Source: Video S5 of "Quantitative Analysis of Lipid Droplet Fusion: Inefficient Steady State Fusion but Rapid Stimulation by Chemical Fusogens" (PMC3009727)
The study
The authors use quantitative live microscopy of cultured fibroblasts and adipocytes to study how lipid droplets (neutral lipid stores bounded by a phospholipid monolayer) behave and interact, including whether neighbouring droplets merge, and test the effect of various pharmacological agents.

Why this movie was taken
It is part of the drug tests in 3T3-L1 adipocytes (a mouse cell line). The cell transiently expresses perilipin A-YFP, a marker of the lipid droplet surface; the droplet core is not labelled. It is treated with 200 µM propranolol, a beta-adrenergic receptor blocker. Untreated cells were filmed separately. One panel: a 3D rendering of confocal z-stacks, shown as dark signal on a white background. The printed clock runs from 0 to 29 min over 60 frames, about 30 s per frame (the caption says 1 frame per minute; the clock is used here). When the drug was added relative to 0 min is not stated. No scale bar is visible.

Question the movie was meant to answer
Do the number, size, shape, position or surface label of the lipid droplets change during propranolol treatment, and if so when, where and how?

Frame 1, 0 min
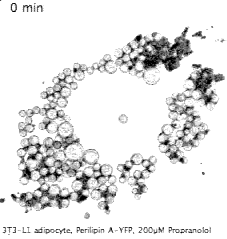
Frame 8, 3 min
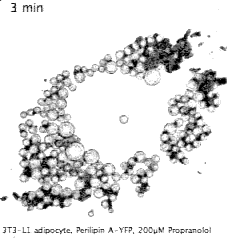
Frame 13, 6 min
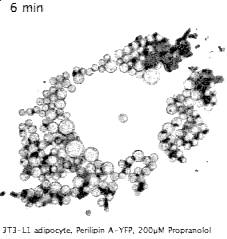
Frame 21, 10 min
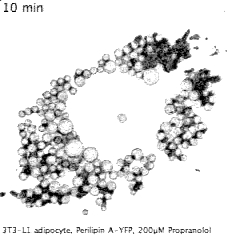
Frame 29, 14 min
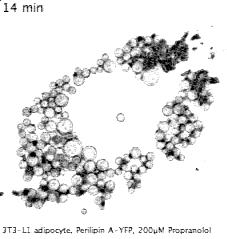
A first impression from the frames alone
One isolated fusion at the start, about 10 min of quiet, then repeated fusion at unconnected sites. Seen: one touching pair in the far-flank cluster becomes one droplet within the first half minute. No further merger can be followed until just after 10 min. Fusions then appear in several separate clusters and continue to the end, with small and medium pairs first and large droplets only from about 19 min. Inference: a gradual, cell-wide change in the monolayers, such as a lipid or drug reaching a threshold, fits better than a local trigger or a wave. The order by size could reflect curvature, coat density or simply the number of contacts. Drug timing is unknown and no untreated cell is shown here, so the lag length and the drug's role remain open.

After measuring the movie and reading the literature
Fat droplets pause, then merge across one cell
In one fat cell treated with a high dose of propranolol, one droplet pair merged at the very start, no merging was detected for the next nine and a half minutes, and then droplets merged repeatedly in several parts of the cell; the source paper already describes delayed, time-limited merging.

Fat cells keep many oil droplets packed together without letting them merge. This movie follows one adipocyte in a high dose of propranolol. The tests that would settle the cause are missing: drug-addition time is unknown, there is one cell, and no untreated adipocyte movie is supplied.

The first reader's timing holds for this cell. Between frames 1 and 2 two small droplets in the right-hand cluster become one of the size expected from conserved volume. Later fits to it are less steady and the whole image changed more at that step, so this single event deserves some caution. A local-change detector then flags 0 of the next 19 steps, about 9.5 minutes. From frame 21 to 22 onward it flags 34 sites in 39 steps, 20 of which I accept by eye as round products. Frame-by-frame viewing agrees. A constant rate is very unlikely to leave such a gap, although the gap was picked after viewing and dense patches cannot be resolved.

The mergers occur in five parts of the cell with no trend across it, which speaks against a spreading wave. They do not gather near recent mergers; at one of three time windows they are farther apart than chance, so I do not claim that pairs act independently. Some neighbours do fuse in sequence, as in the flank chain. The claimed order by size is not supported: 20 accepted products show no significant trend, though the test is weak.

A shared, gradual weakening of the droplet surface remains the best account, but it is inferred. The droplet field begins to contract before the burst, so packing may help, although the authors report that rounding alone causes no fusion. Of five other movies opened, one, with H-89, partly repeats the quiet-then-active course, while the SR 59230A movie shows no clear shared lag.

The source paper already carries the main result. It calls fusion temporally regulated, gives delays for H-89 and propranolol, shows this same cell in Figure 3b, and reports no fusion in untreated labelled cells over 45 minutes. It also proposes surface disruption. Since it puts propranolol onset near 45 minutes after addition, the movie clock probably starts well after the drug; the ten minutes are not the true lag. What is left as new is the event timing in one cell and one early merger. A sharp threshold cannot be told from a rising rate, and drug insertion, phosphatidic acid and coat loss remain untested.

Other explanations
1) Packing or rounding, 30% as a contributor. For: outline area 0.98 at frame 13, 0.97 at 16, 0.95 at 22, 0.81 near the end. Against: the outline is threshold-based and dimming may shrink it; fusion shrinks it later; the paper reports that rounding or cytoskeletal drugs alone cause no fusion.
2) Phosphatidic acid build-up, 15%. For: it promotes coalescence in yeast and of artificial droplets. Against: not measured; H-89, ML-7 and SR 59230A also act.
3) Spreading trigger across the cell, below 10%: no spatial trend. Local sequential fusion does occur: the flank chain fuses repeatedly, as the Fig. 3b inset shows, so local repeats are not excluded.
4) Constant rate with a chance gap, below 2% for resolvable droplets; missed fusions in dense patches remain possible.
5) Size-dependent threshold (curvature or coat density), 15%: no significant trend in 20 events, low power.
6) Early event is a rendering artefact, about 10%: volume fits, but later fits vary and step 1->2 changed overall. Constitutive fusion and early drug effect cannot be separated.

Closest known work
PMC3009727 (opened; source, nearest): same cell, delayed and time-limited fusion, same surface-disruption idea. Left as new: only the event-by-event timing in this cell and the single early event. PMC3145623 (opened in passages): phosphatidic acid promotes coalescence in yeast and artificial droplets; no propranolol timing was returned. PMC12692553 (opened in passages): composition-dependent monolayer fusion barrier in protein-free droplets; no drug or cell. PMC4755750 and PMC3237475 (not opened, abstracts only): CIDEA and FSP27 promote droplet fusion. Six searches returned no abstract on propranolol-induced fusion kinetics; this is not proof of absence.

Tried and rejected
Automatic circle fits to all flags often locked onto background gaps; unfiltered they give rho -0.14, p 0.42 for size against time, so I used 20 fits accepted by eye, a subjective filter. Whole-frame difference and dark area follow focus, brightness and bleaching. The detector on S3 gives false hits at the start. A gap opening at 5->6 in the lower left looked like a possible fusion but reads as a shift and is not flagged. Wave test negative. The neighbour test gave no attraction and, at one of three windows, a hint of repulsion, perhaps because the detector joins adjacent events or a fusion uses up local contacts (explanation inferred).

